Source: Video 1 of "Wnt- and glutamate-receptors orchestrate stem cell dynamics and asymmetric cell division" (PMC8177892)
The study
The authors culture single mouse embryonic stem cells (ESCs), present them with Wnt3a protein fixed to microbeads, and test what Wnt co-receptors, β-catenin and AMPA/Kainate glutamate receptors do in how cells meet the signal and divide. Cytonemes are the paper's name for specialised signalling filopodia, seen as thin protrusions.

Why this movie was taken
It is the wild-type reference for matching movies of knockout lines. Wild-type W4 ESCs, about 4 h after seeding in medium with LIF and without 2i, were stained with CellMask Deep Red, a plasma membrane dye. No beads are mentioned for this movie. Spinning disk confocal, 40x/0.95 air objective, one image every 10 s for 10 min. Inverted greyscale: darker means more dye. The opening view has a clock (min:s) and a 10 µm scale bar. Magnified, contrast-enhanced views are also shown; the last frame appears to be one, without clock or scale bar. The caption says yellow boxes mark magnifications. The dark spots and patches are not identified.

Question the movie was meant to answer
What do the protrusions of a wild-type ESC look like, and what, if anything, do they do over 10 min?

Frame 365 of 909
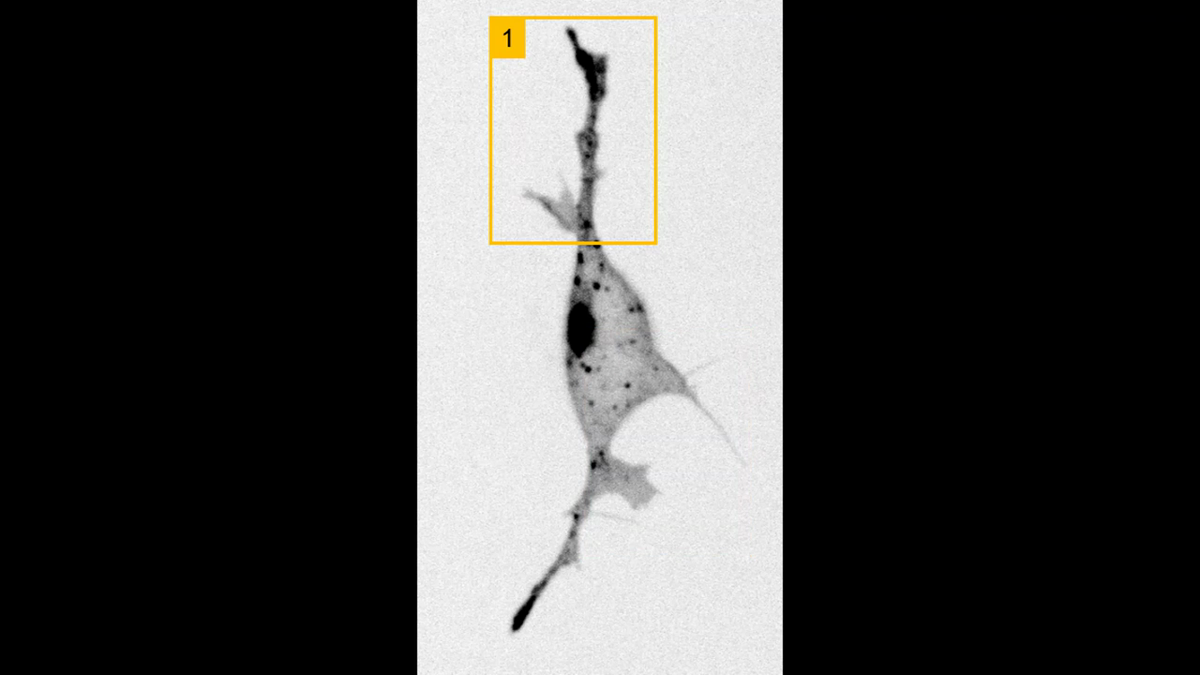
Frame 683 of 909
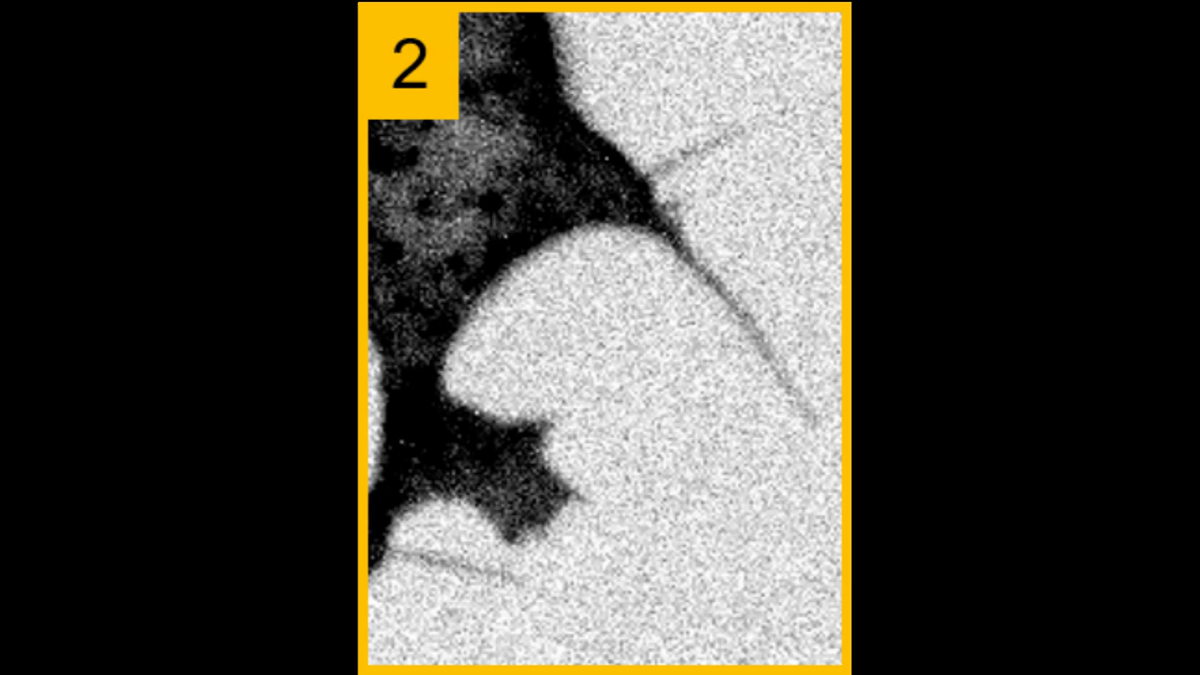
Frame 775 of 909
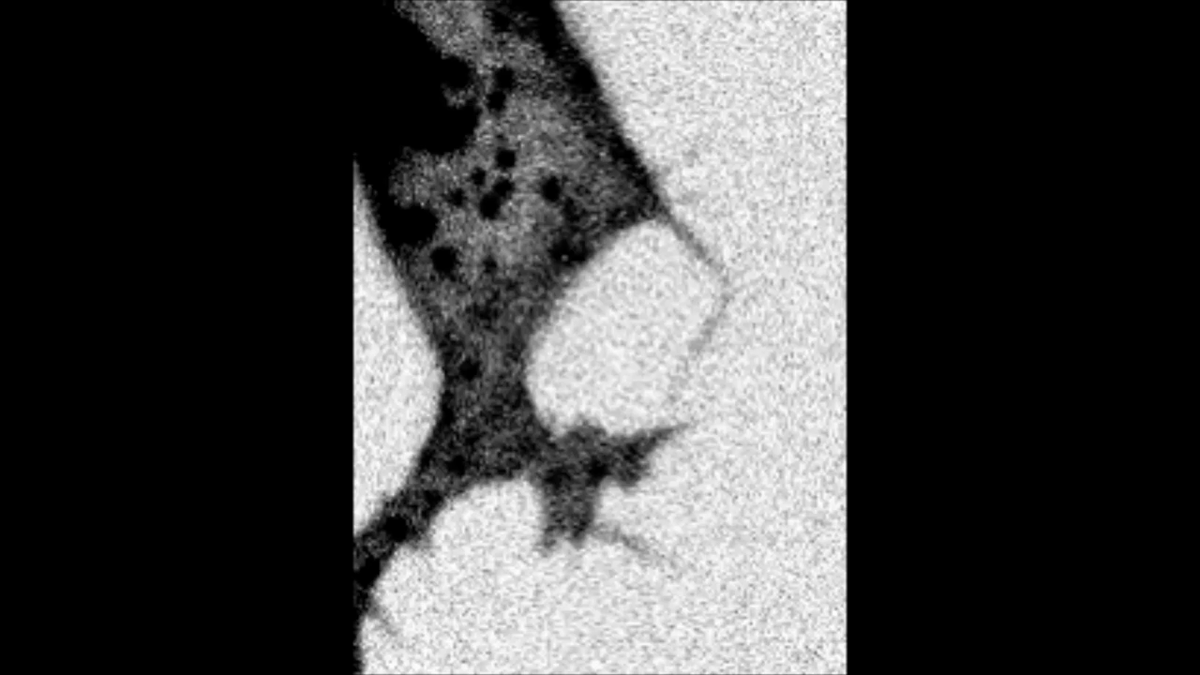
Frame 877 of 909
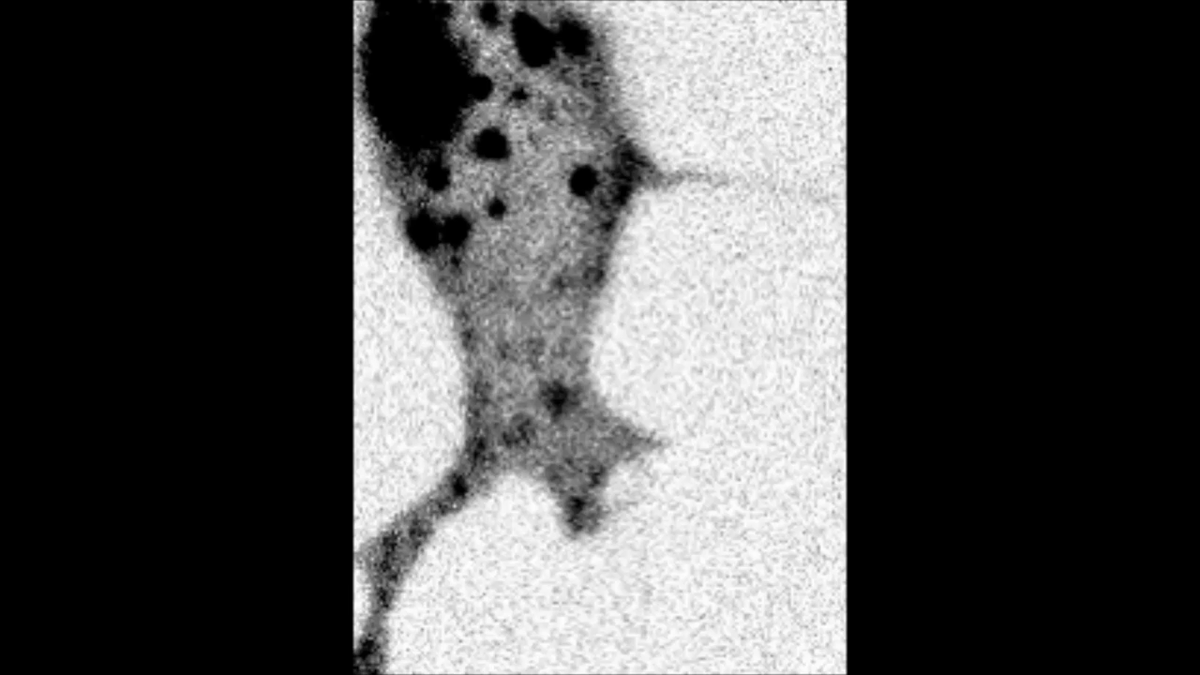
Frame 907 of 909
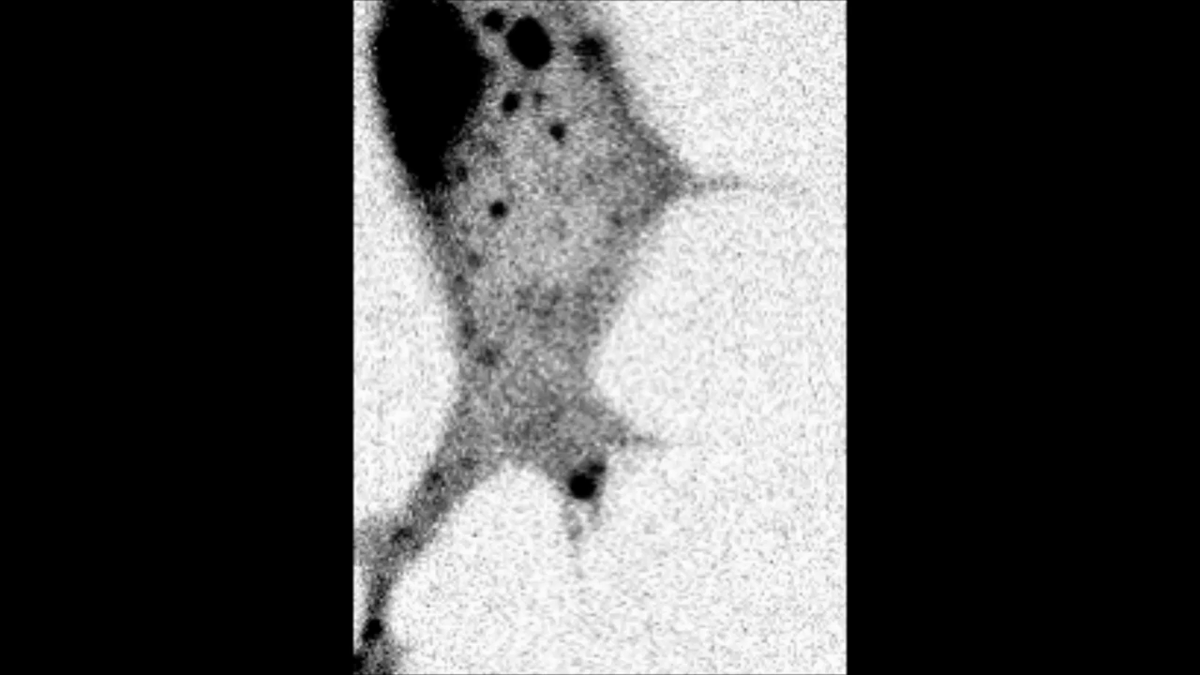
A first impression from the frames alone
The corner that lost its filopodium opens a small fan, which narrows into a new filopodium in a different direction. Seen: after the last arm of the old filopodium goes, a fan about 3 µm long opens at the same corner, narrows to a spike and grows steadily (about 3 µm per minute) along a new axis. Known: branched Arp2/3 networks can be reorganised into fascin bundles in vitro. Inferred: the cell keeps a reusable nucleation or adhesion site at this corner, and a short branched-actin phase resets the filopodium's direction, so one site can search several angles in turn.

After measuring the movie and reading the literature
A thin feeler vanishes, then another regrows there
In the one wild-type mouse stem cell filmed, a thin protrusion vanished from a corner, small sheets came and went there for about a minute, and one new thin protrusion grew out about 40-45 degrees away from the old one; it is ordinary protrusion behaviour, and the paper's own supplementary figures show stages like it in other cells.

The tests that the proposed mechanism needs cannot be run here: there is no actin, Arp2/3 or adhesion label, no inhibitor, one wild-type cell and one complete event. What could be checked on direction came out partly against it.

In that cell a tapered corner carries two filopodia, a long one pointing down-right and a faint one pointing up-right. The long one shortens from 10.5 to 5.4 um while fading and is gone between 4:40 and 4:50; in a single confocal plane this may be collapse, detachment or loss of focus. At 5:00-5:20 a sheet 3.0-3.8 um long opens, pointing slightly up. It does not narrow into the new filopodium, as first described: by 5:30 it has pulled back, a smaller fork appears at 5:40 pointing slightly down, becomes a spike at 5:50 and lies horizontal from 6:00. The spike reaches 7-8 um, about 2.4 um per minute on average but unevenly, and its base opens into a sheet again. Old and new axes differ by 40-45 degrees. The new one, unlike the old one, points straight out between the two cell edges, so corner shape may be enough to explain its direction; this is one case and partly circular.

In five other movies, six magnified runs in five knockout cells were followed. One shows a comparable sequence: an Lrp5 knockout corner with filopodium, fan, filopodium. There the axis shifted by about 25-35 degrees for about a minute, then returned to the old direction, and the filopodium had already swung before that fan. Sheets giving rise to filopodia were seen in 3 of 5 movies. One regrowth had no visible fan, and one sheet formed while its filopodium persisted. A fan is thus neither always needed nor shown to reset direction.

The source text passages I read do not discuss this, but its supplementary figures picture it: filopodium, fan and spikes in the Lrp5 knockout, and sheet, rod and redirected spike in the GriK1/3 knockout. Nearest published work: edge patches with Arp2/3 and adhesion proteins converging into filopodia that re-extend in new directions (PMC5651867), and filopodia that sweep and twist, including in mouse ESCs (PMC8960877).

I conclude that the event is real in outline, and most likely ordinary sheet-filopodium alternation at a protrusive corner. A reused site remains possible but untested; a directional reset by the fan is not supported. What is left as new is one measured wild-type example.

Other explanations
1) Reusable nucleation/adhesion site plus branched-actin reset of direction (first reader). Tests needed and not possible here: actin, Arp2/3 and adhesion labels; Arp2/3 inhibition; many events against a chance model. For: new base within about 1 um of the old in 1 event (inference from manual anchors). Against: Lrp5KO corner, peak axis 194-198 degrees before the fan, 160-170 for about a minute after it, then 190-202 from frame 1557, i.e. back to the old axis (automatic corner, noisy, last two points failed); the same filopodium earlier swung from about 224-248 to about 194-206 degrees before that fan; 1 regrowth without a visible fan (Video 2 clone #1, frames 845-925, a check, every 8th file frame, so a brief fan could be missed); sheets at the base of a filopodium that persists (Video 7, frames 1021-1045). About 0.08.
2) Swinging or twisting of a persisting protrusion in 3D. For: GriK1/3KO sheet/spike swings while it exists; rotation shown in mouse ESC filopodia (PMC8960877). Against: the wild-type fan shrinks between the two directions. Contributor, about 0.3.
3) The old arm left the focal plane rather than being lost: 5.4 um vanishes within 10 s after fading; single plane, cannot be excluded; about 0.3 for that step only.
4) Direction follows corner geometry: see best explanation; consistent in 1 case, not tested elsewhere.
5) Display or splicing artefact: same in both renderings, regular cadence; under 0.03.

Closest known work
Opened: PMC5651867 (passages) - nearest. Arp2/3, vinculin and integrin gather at the cell edge, converge to a filopodium base, and filopodia extend in several cycles with sharp direction changes. Same: edge precursor, repeated extension, new direction. Differs: second cycle starts at the filopodium tip, labelled myosin-X-expressing cells; here regrowth is from the cell corner after loss, membrane dye only.
Opened: PMC8960877 (passages) - filopodia sweep, rotate and buckle, including in naive mouse ESCs; gives a direction change without any reset.
Opened: PMC7132109 (passages) - the group's earlier ESC cytoneme paper; actin-based, dynamic; no fan-to-filopodium reset in the passages returned.
Opened: PMC8177892 (source; checks, figures above).
Abstract only: PMC2538570 (Arp2/3 network to fascin bundles in vitro), PMC2639383 (Arp2/3 puncta in filopodia and lamellipodia), both; PMC4167701 (lamellipodium cycles and filopodia shaft adhesions).
Left as new: only one wild-type ESC example of loss, sheet, regrowth at one corner with measured times and angles.

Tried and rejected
Automatic corner detection in the main movie jumped onto the fan and gave impossible lengths; replaced by manual anchors. Base-to-tip lengths from the horizontal kymograph rejected because the base followed the widening sheet. First corner-geometry script printed nothing; edge columns of a check caught the crop border; repeated successfully in a check for 3:00 onward (values at 0:00-2:00 still fail and are not used). Video 2 angle track uses an automatic corner that follows the fan, its width readings are not used and angles at frames 1521-1525 (110 degrees, edge of range) and 1585-1589 (250) are failures. 67 px scale bar was the black margin; 64 px used. Site reuse against chance: not run, too few events; the thin-protrusion map is descriptive only.

